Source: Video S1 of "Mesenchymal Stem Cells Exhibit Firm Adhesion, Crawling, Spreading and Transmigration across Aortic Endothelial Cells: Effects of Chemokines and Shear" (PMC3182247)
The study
The authors perfuse mouse bone-marrow mesenchymal stem cells (mMSCs) over cultured mouse aortic endothelial cells (MAECs, a line from p53-deficient mouse aorta) in a flow chamber, and test how chemokines and shear stress affect the way the two cell types interact.

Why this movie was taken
It belongs to the continuous-flow assay, in which mMSCs in serum-free medium (1 million per ml) are perfused without a stop in flow. The MAECs were grown to confluence in a microslide, stimulated with TNFα (100 ng/ml, 16 h), then given the chemokine CXCL16 (100 ng/ml, 30 min). Single-panel phase contrast, no fluorescent marker, 37 °C, magnification ×200. The caption says after 4 minutes of continuous flow; the standard wall shear stress was 0.1 Pa, though a slower rate was also tried and the caption does not say which is shown. Flow direction, frame interval and scale bar are not given, and there is no clock. The first and last frames show different fields, so the view probably shifts.

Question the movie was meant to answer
How do mMSCs behave at the endothelial layer while flow is continuous?

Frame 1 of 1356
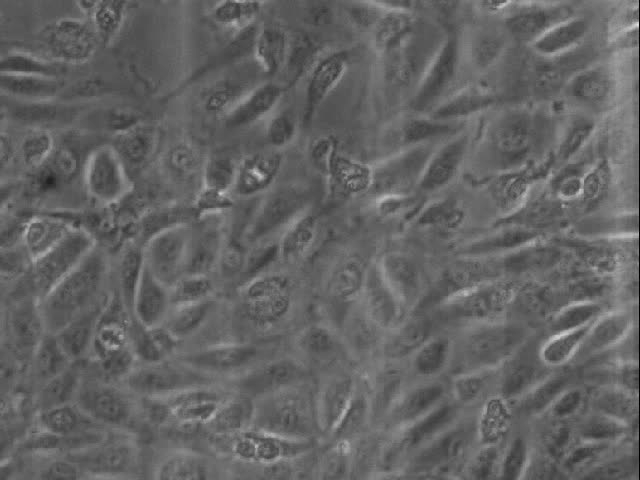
The endothelial layer is acting as a model of an inflamed vessel wall, and the experiment asks whether stem cells carried past it can be caught. In other work, TNFα acts through NF-κB to make endothelial cells display E- and P-selectin, VCAM-1 and ICAM-1. Added CXCL16 may be held on the cell surface, where it could signal through CXCR6 on arriving mMSCs and strengthen integrin binding. In leukocytes this sequence gives tethering, rolling, firm arrest and then crawling through the layer. Under unbroken flow, an mMSC must form bonds within a very brief contact, before drag pulls it away; 0.1 Pa, if that is the rate here, is a low, venule-like stress.

At this moment the MAECs form a nearly continuous but uneven sheet. Most are flat, with visible nuclei and nucleoli, while others are spindle-shaped and partly overlap, with no single alignment. Several are granular or retracted, with bright edges and thin, flat areas beside them, probably reflecting TNFα activation or stress. One small, bright-rimmed rounded cell lies among flattened cells; it could be a bound mMSC or a rounded MAEC, since nothing labels the two types. Soft parallel bands lie over the sheet along one axis and are probably suspended cells blurred by their motion, but a single frame cannot show movement, rolling or arrest.

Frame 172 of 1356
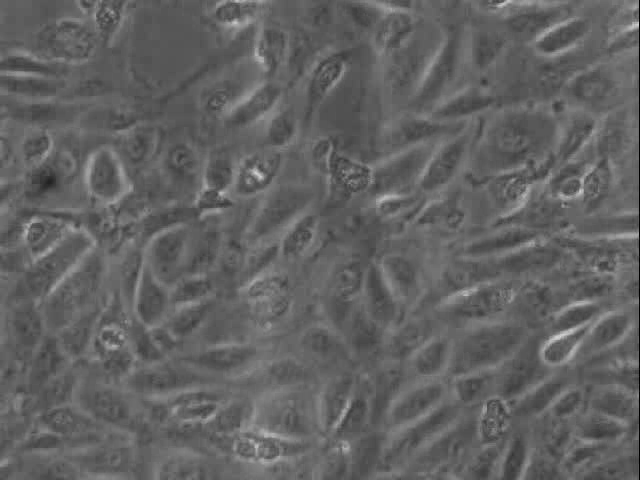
Suspended cells, presumably mMSCs, are probably sweeping over the layer without being caught. Soft, parallel streaks cross the view and vanish, each at a new place and all along one axis, as out-of-focus cells would look if carried too fast for the exposure; uneven lighting is less likely. At 0.1 Pa, a cell this size near the wall should travel about a millimetre per second, leaving very little time for bonds to form.

No new cell stops or visibly rolls on the MAECs, although streaks cannot exclude very brief tethers. Selectin-type capture is therefore not evident here, and CXCL16 can strengthen integrin binding only after contact.

The MAECs keep their outlines and contacts, so this interval is short compared with endothelial remodelling. The small bright-rimmed cell also stays put, so it is firmly attached, but its identity remains unresolved.

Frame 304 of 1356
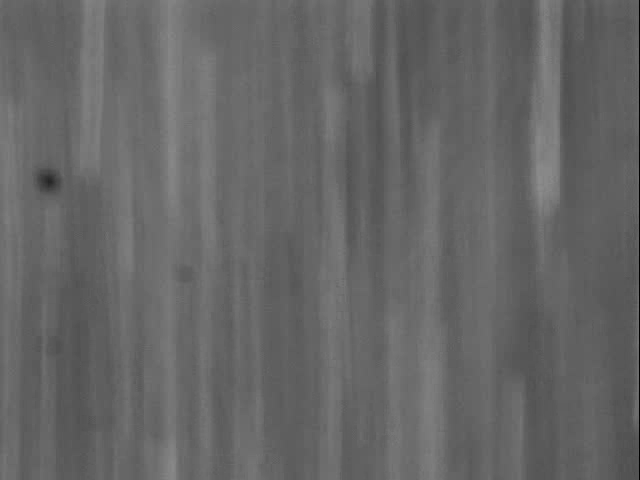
The suspended cells, presumably mMSCs, keep passing over the inflamed layer without staying on it. Until shortly before this frame, blurred tracks cross at new positions while the MAECs beneath stay sharp, so these tracks come from objects in the stream. None leaves behind a rounded, bright cell. Cells are therefore being delivered repeatedly to this patch, but the TNFα- and CXCL16-treated surface is probably not forming bonds fast enough, or strong enough, to hold them against drag. Height also matters: cells travelling well above the wall could never touch endothelial adhesion molecules.

The MAECs stay spread and joined, and the small bright-rimmed cell keeps its place, as expected of established adhesion under this flow.

The sudden loss of all endothelial detail is most likely the field being moved, because specks in the optics stay fixed while everything else smears. It should not be read as MAEC detachment or a burst of mMSCs, and adhesion cannot be judged in this frame.

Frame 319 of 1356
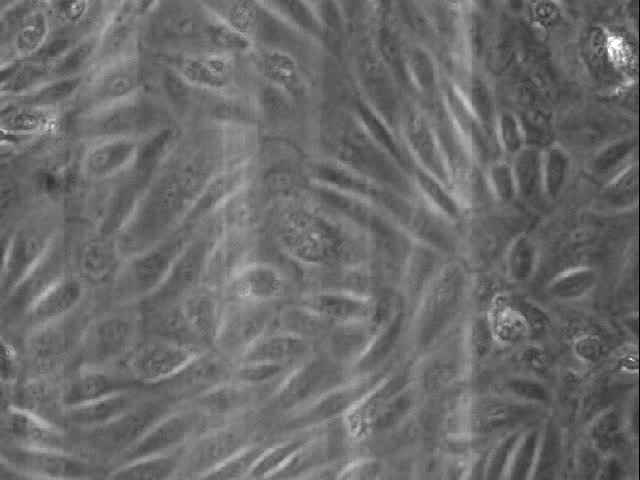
The endothelium now in view has also been under the stream of suspended cells, so it gives a second test of whether they stay. Even after about four minutes of flow, by the caption, this patch carries no carpet of small, round, bright cells, so firm capture is probably rare here too. A few bright, granular bodies sit on or among the MAECs. Their irregular outlines suit stressed or retracting endothelial cells, but bound mMSCs cannot be excluded, and any arrest would have happened unseen.

The MAECs form a joined sheet in which compact, oval cells adjoin fans of spindle-shaped ones. They do not share the axis of the streaks, as expected: in other endothelia, alignment with flow takes hours and usually higher shear. Soft bands along that axis suggest that cells are still passing overhead, though image compression may leave some traces.

The smear resolving into different cells confirms that the field moved and the layer did not detach.

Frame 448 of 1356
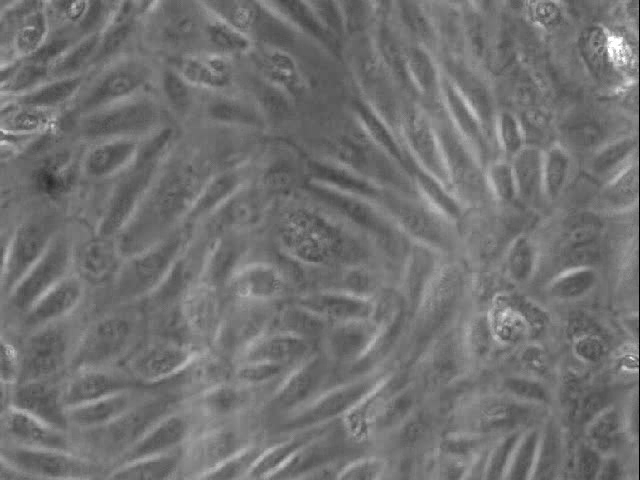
The suspended cells, presumably mMSCs, still pass over this second patch without being captured. Blurred tracks appear along the same axis at changing positions and then fade, and no new rounded cell is left on the MAECs. Those bands seen on arrival were therefore mainly passing cells rather than persistent traces.

One track has visible ends and spans several endothelial cell lengths. How fast and how high that cell travelled depends on the exposure, which is not stated. The view changes only about every third frame, so at ordinary playback each picture could collect light for up to an eighth of a second. A cell skimming the wall at about a millimetre per second could then smear over roughly a hundred micrometres, while a shorter exposure would mean a faster, higher cell. Poor wall contact may thus limit capture as much as weak bonding does, but track length alone does not show that these cells were out of reach of endothelial adhesion molecules.

The bright granular bodies neither roll nor detach, so they are firmly held, whether they are stressed MAECs or mMSCs bound earlier. The MAECs keep their shapes and contacts, with no visible response to the passing cells.

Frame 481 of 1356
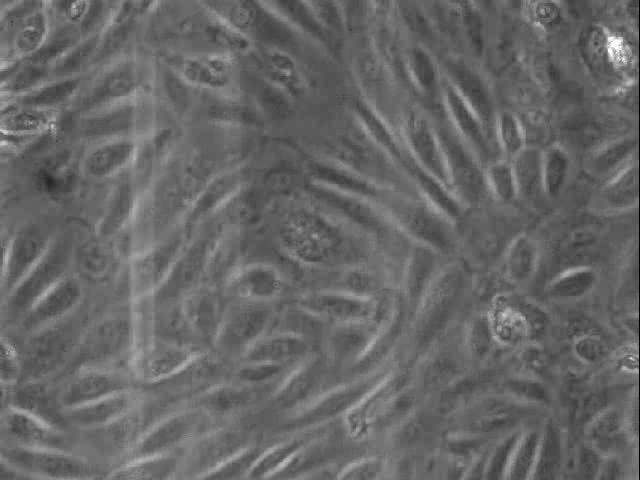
The stream keeps delivering suspended cells, presumably mMSCs, to this patch, and the endothelium still catches none. Nearly every moment sampled shows one or more fresh tracks on the same axis, each gone by the next, with no rounded cell left along its path and no cell creeping over the MAECs as a rolling cell would. Some tracks now have clear ends and straight parallel edges about as far apart as one cell is wide, which strengthens the reading of single cells blurred by speed.

The latest track runs about two-thirds of the way across the view, more than ten times its own width. With a short exposure that would mean several millimetres per second, well above the wall; with an exposure near the picture interval it could mean only a millimetre or two per second, which near-wall cells can reach at 0.1 Pa. Its crisp edges also suggest a cell not far from focus. Some cells may therefore pass close to the TNFα- and CXCL16-treated surface and still not bind, but absence of capture here cannot by itself show that the surface is non-adhesive.

The MAECs and attached granular bodies do not visibly change.

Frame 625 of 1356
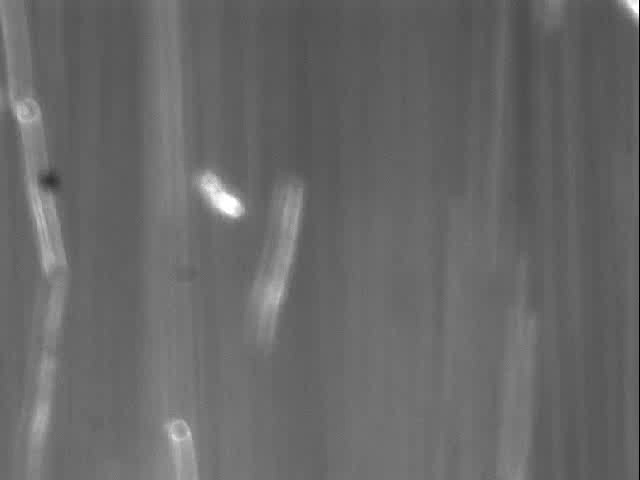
The endothelium caught no suspended cells, presumably mMSCs, on this second patch for as long as it stayed in view. Fresh tracks kept appearing and fading on one axis, no round cell remained, and the MAECs and their attached granular bodies held position until shortly before this frame.

The MAEC sheet then blurs and disappears together, its bright attached body drawn out along the axis, while the fixed dark speck in the optics stays, so the field is probably being moved again, with a change of focus. A monolayer peeling off this abruptly is much less likely.

Two round, bright-rimmed bodies now show clear outlines. One lies at the end of a band about as wide as itself and the other where bands meet, consistent with rounded single cells drawn out by motion. Their bands lean sideways at the same slope and one bends back, a movement that smooth flow would not give but a shifting field would. A brighter two-lobed body is hardly drawn out at all. Field movement and flow are therefore mixed here: the bodies could be mMSCs in the stream or cells fixed to a wall, and none of this is evidence of rolling.

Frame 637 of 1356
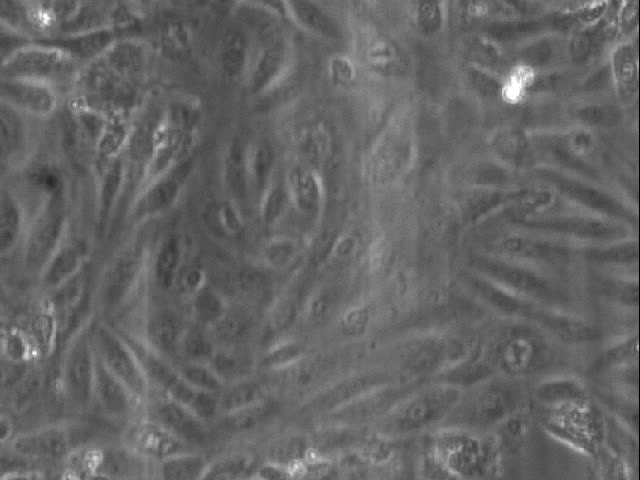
The suspended cells, presumably mMSCs, are flowing through the lumen as separate, rounded cells, while the MAEC sheet below remains joined. With the endothelium out of view, several cells form straight tracks along the flow axis, ranging from roughly five to more than fifteen cell diameters. A moving stage would draw attached cells into matching smears, so the unequal lengths suggest cells moving at different speeds at different heights; the focus was probably raised into the stream. Some tracks end in sharp rings, but with exposure unknown and the field moving, this is not evidence of braking or tethering.

When the endothelium returns, oval cells and fans of spindle-shaped cells are intact, and no crowd of large, bright, round cells lies on them. Capture therefore still looks rare despite a plentiful supply. This is probably a new patch, since none of its cells match those of the second. A bright body of two touching lobes, each only slightly smaller than the ringed cells just seen in the stream, could be bound mMSCs, rounded MAECs or dying cells. Several smaller rings are less likely to be whole mMSCs.

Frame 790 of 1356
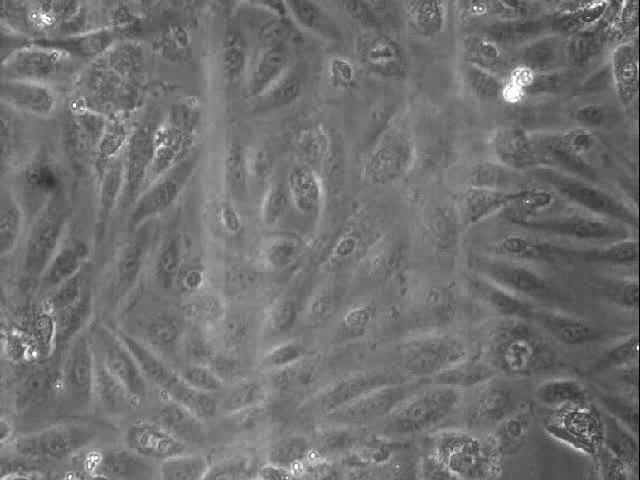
The endothelium again lets the suspended cells, presumably mMSCs, go by: blurred tracks keep appearing at new positions along the flow axis and vanish, leaving no newly attached round cell and no cell creeping over the MAECs. The layer came into sharper focus late in the interval, so its crisper nuclei and granules are not a cellular response. This view is a better test of capture, because a cell stopped on the wall should now stand out clearly.

The bright two-lobed body resolves into touching rounded bodies and does not shift, so it is firmly held. It could still be bound mMSCs or a rounded or dying MAEC.

One MAEC has a dark bar across a clear oval, probably a metaphase plate seen edge-on, so this p53-deficient layer may still be dividing despite TNFα. The bar does not separate into two sets, which fits an interval short relative to mitosis, though a stalled division would look the same.

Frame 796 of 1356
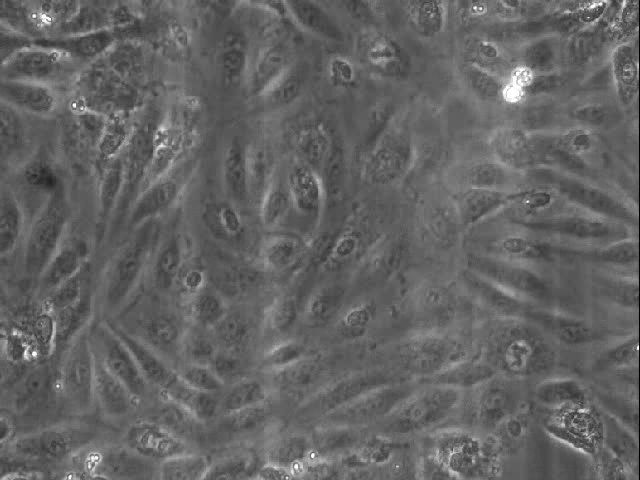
The suspended cells, presumably mMSCs, are still being carried past without stopping. The broad bands that veiled the central MAECs fade within a couple of frames and fainter ones lie elsewhere, but no round cell is left where they passed. The nuclei and cell edges beneath become clearer because less blurred material lies over them, not because the endothelium has responded.

With the veil gone, one small bright-rimmed oval has a flat, darker skirt beside it. It is probably the nucleus or thickened centre of a spread MAEC rather than a caught mMSC, so not every ring should be counted as a possible arrest. The bright touching bodies remain fixed and unidentified.

The bar-like chromosome plate has not separated. Another MAEC, near the spindle-shaped fan, holds dark clumps in a clear oval, possibly an earlier mitotic stage, which modestly supports a layer that is still dividing.

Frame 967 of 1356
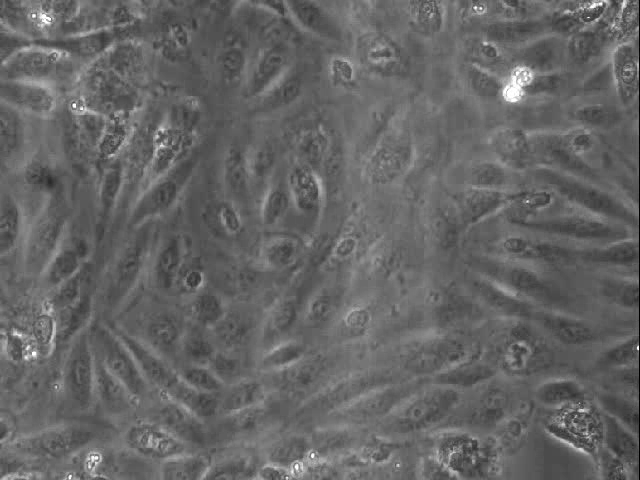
The endothelium still captures none of the suspended cells, presumably mMSCs, although delivery continues. Broad blurred bands pass over the granular MAECs and the centre of the sheet, then fade or give way to others on the same axis. The nuclei beneath keep their positions, and no new rounded cell remains. With the wall in focus, a lasting arrest should be visible, so firm adhesion is probably rare here. Brief tethers, or cells passing too high to touch, cannot be excluded.

One bright granular body beside the spindle-shaped fan does change: its curved bright mass dims and breaks into small separate pieces, while the compact oval nucleus next to it stays as it was. It is probably a dying MAEC or attached debris coming apart; nothing arrives from the stream to cause it.

The smooth gap beside the retracted, granular MAEC, probably bare substrate or a very thin cell margin, neither gains a cell nor visibly widens. The layer therefore withstands this flow, and the bright touching bodies stay bound.

The bar-like chromosome plate remains single and the clumped nucleus shows no clear progression. Mitosis normally takes tens of minutes, so this is expected if the interval is only seconds and does not show arrest.

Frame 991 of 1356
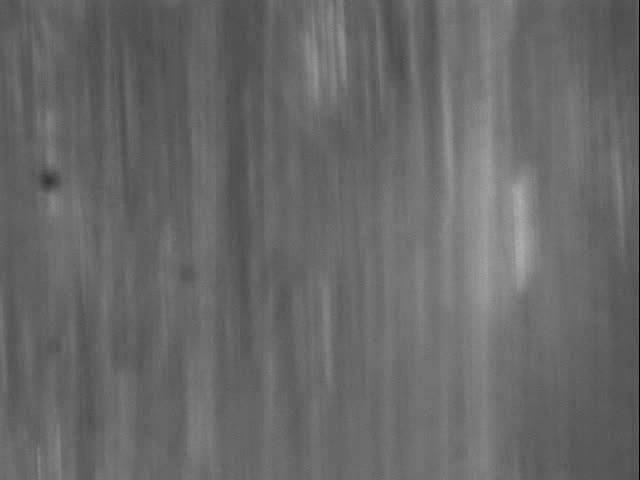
The endothelium caught no suspended cells, presumably mMSCs, before this view was lost. Blurred bands kept shifting across the centre of the sheet along the flow axis, and no new round cell stayed in their wake. The MAECs, the smooth gap beside the retracted cell and the bright touching bodies all held position, and the bar-like chromosome plate was still single. Delivery without lasting arrest therefore continued, although brief tethers or cells passing too high to touch remain possible.

The layer probably did not detach after that. All endothelial detail turns at once into fine parallel smears while the fixed speck stays sharp, as expected if the field is being moved along the channel. A short bright streak appears in line with the touching bodies, then lies farther along the same axis, so it is probably those bodies carried with the wall rather than an mMSC released into flow. Because this smear shares the flow axis, passing cells cannot be separated from attached ones here, and adhesion cannot be judged.

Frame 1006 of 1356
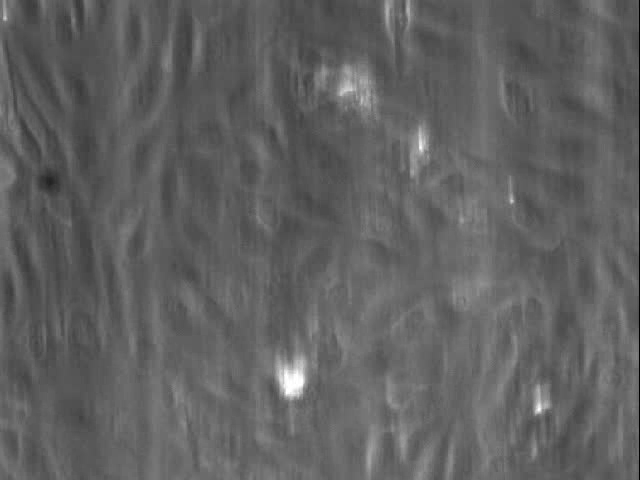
The MAEC layer is intact after the move. The view settles on what is probably a new patch, where spindle-shaped cells in curved bundles border a broader area of flatter, overlapping cells. This supports my reading that the field moved and the sheet did not peel off.

One bright body could be mistaken for an mMSC braking and arresting, because its streak shortens and slows into a compact shape. A granular patch and a thin bright edge beside it shift by about the same amount along the same axis and sharpen together, so all three are fixed to the wall and the slowing is the stage's. The body was therefore already attached, as a bound mMSC or a rounded or dying MAEC.

A few other bright bodies are similarly ambiguous, but no crowd of round cells covers this patch, so lasting capture probably remains uncommon. Faint axial bands may be passing cells, though residual smear prevents judging new adhesion yet.

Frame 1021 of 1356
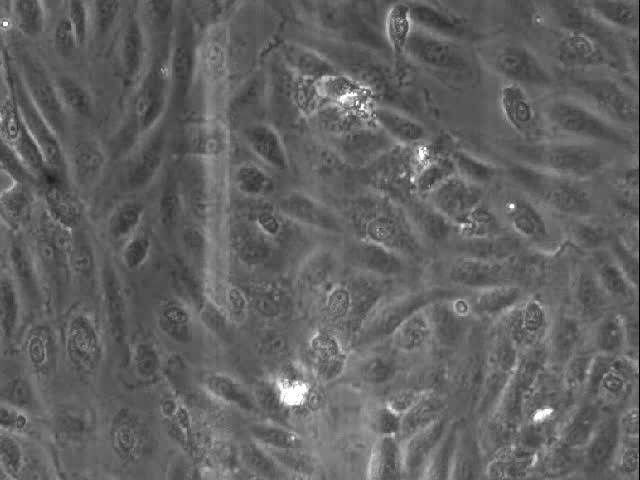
The suspended cells, presumably mMSCs, are still streaming past this newly settled patch, and the endothelium again holds none of them. Tracks cross along the flow axis at a different place in nearly every moment. The latest is straight-edged, about one rounded cell wide and roughly eleven times as long, with MAEC nuclei still visible through it. It is probably one fast cell passing near focus; its height above the wall cannot be read without the exposure. No round cell stays or creeps along any track.

With the wall sharp, the large bright body resolves into a ragged clump, and the neighbouring granular patch into vesicles and fragments. The patch looks like a dying MAEC. The clump is harder to place, because in the same study's movies of cells allowed to settle first, attached mMSCs are bright, about this size relative to the MAECs, and sometimes ragged-edged with fine projections; it could be either. The smooth bright oval is ambiguous. The small ring is clearly narrower than those mMSCs and is probably a cell fragment or vesicle.

The other MAECs are spread and joined, with clear nuclei and nucleoli. A few are compact with bright rims, one trailing a thin tail, probably partly retracted. None visibly changes shape, so the passing cells provoke no response on this short timescale.

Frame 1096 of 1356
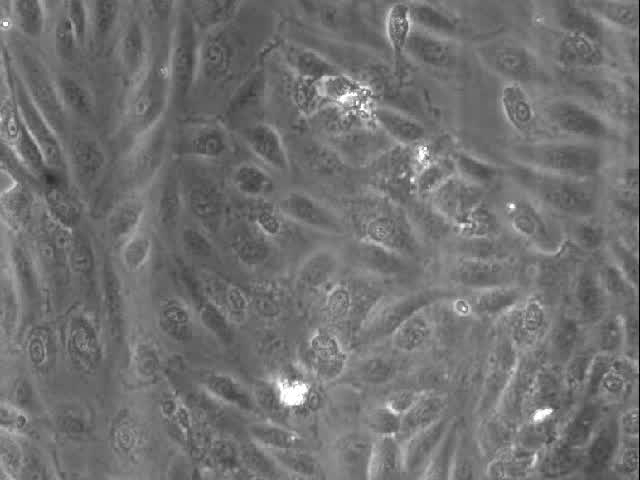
The endothelium again captured none of the suspended cells, presumably mMSCs. The sharp-edged track seen last time is gone, and the MAEC nuclei along its path are clear, with no round cell left on them and none creeping downstream. Later passages end in a broad haze over the spindle-shaped MAECs. Bands this wide and soft probably come from cells well out of focus, high in the lumen, where they cannot touch adhesion molecules on the wall, so scarce contact may again limit capture alongside weak bonding.

A compact, dark MAEC beside the spindle-shaped bundle turns pale, but its neighbours lighten with it, so it lies under the haze and has not rounded up or lost its contents.

The small ring is the one body that changes. Its grey centre gains a bright spot while it shifts by only a fraction of its width, and the nuclei around it stay equally sharp, so this is not a focus change. It is probably a loosely held vesicle or cell fragment being rocked by the flow, or one whose contents are moving; it is too small for a settling mMSC. The ragged clump, smooth oval and tailed cell stay in place, which shows attachment but not which are mMSCs, if any.

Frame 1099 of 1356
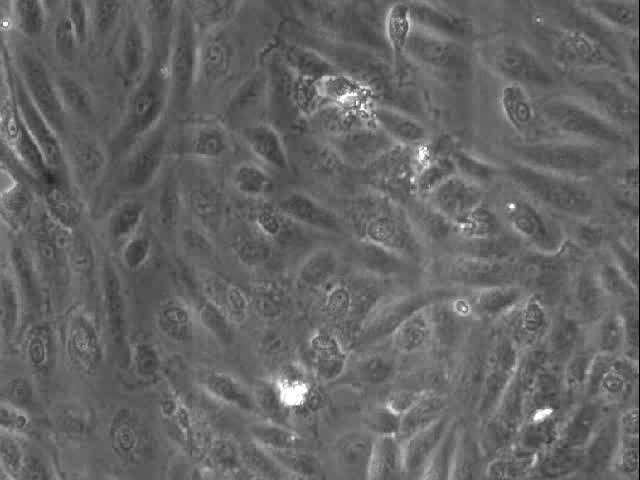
The haze over the spindle-shaped MAECs lifts within two or three frames, which supports reading it as a suspended cell, or several, presumably mMSCs, carried past high in the lumen. The compact MAEC beside the bundle turns dark again, and so do its neighbours and the elongated cells across the sheet, all in the same places and with the same outlines. A real loss of contents or rounding up would not reverse this fast, so the paling was optical, as I suggested.

The stream leaves no round cell on the newly cleared endothelium, and nothing creeps along it. This is one more passage without capture, but a weak test of the TNFα- and CXCL16-treated surface, because cells this far out of focus probably never touched it.

The ragged clump, smooth oval, small ring and tailed cell stay fixed, and the MAECs show no response.

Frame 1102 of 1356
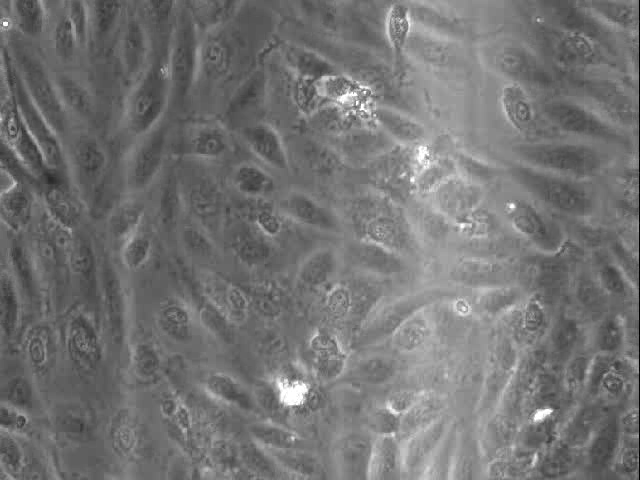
Another suspended cell, or several, presumably mMSCs, is probably passing high in the lumen, now over a different part of the endothelium. Within three frames a broad, soft-edged haze spreads the length of the view over the MAECs between the vesicle-filled patch and the tailed cell's neighbours, and a fainter one lies beside the spindle-shaped bundle. The dark MAEC next to the vesicles pales, and the compact one by the bundle pales again, but both keep their places, as do the nuclei and bright granules around them. Because this paling has already reversed once, it is better explained by out-of-focus material overhead than by cells losing contents.

The haze contains no sharp, cell-wide track, so probably nothing touched the wall here, and the TNFα- and CXCL16-treated surface was again hardly tested. No new round cell is attached. The ragged clump, smooth oval, small ring and tailed cell hold firm, and the MAECs show no shape response.

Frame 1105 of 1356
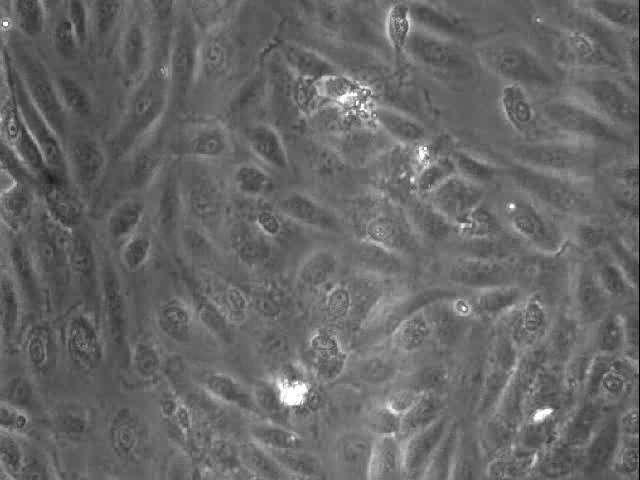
The suspended cells, presumably mMSCs, have again passed overhead without stopping. The haze over the MAECs beside the vesicle-filled patch is gone within three frames. The dark MAEC there and the compact one by the bundle regain their contrast in the same places, a second quick reversal that further supports an optical cause rather than lost cell contents.

The elongated MAECs beyond the two-lobed-looking cell with a clear nucleus now fade in their turn. This new veil lies to one side of the old one, across the flow axis, so it probably comes from different cells on a parallel path rather than one cell drifting sideways. It is too soft to place anything at the wall.

No round cell is left on the cleared endothelium and nothing creeps over it, so capture is still not seen, but contact was probably hardly tested. The ragged clump, smooth oval, small ring and tailed cell remain attached.

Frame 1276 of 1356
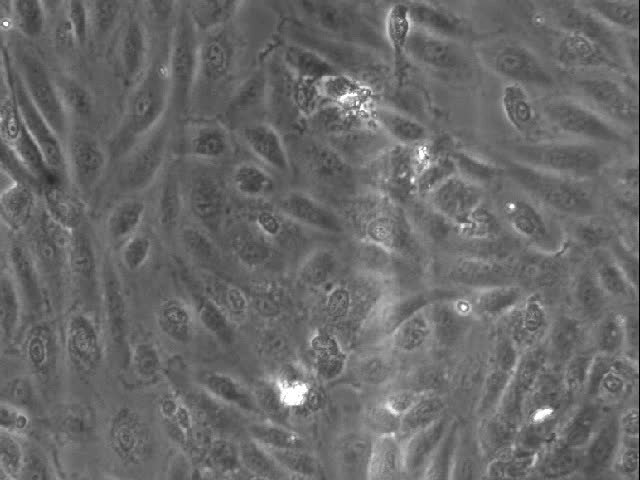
The endothelium still catches none of the suspended cells, presumably mMSCs, over the longest stretch yet sampled on this patch. Soft bands keep crossing at changing places along the flow axis, now near the arched, elongated cell, and early in the interval a few narrower tracks with crisp ends cross by the spindle-shaped bundle. Each clears without leaving a round cell or one creeping downstream. At least some cells probably pass near enough to the wall to be almost in focus and still do not stay.

A rolling cell should remain recognisable at the wall, and no cell-sized body persists across three successive pictures, so sustained slow rolling is unlikely, though brief tethers could be missed. Besides poor wall contact, selectin support may be weak: in other endothelia E-selectin often peaks hours after TNFα and falls by 16 h, and MSCs are often reported to carry few selectin ligands. Neither is measured here.

The small ring keeps its place while its bright spot grows to fill most of its centre, again suggesting a loosely held fragment that turns or changes inside. The ragged clump, smooth oval and tailed cell withstand the flow. The MAECs keep their contacts and outlines, and any small change in contrast probably reflects less haze, not activation.

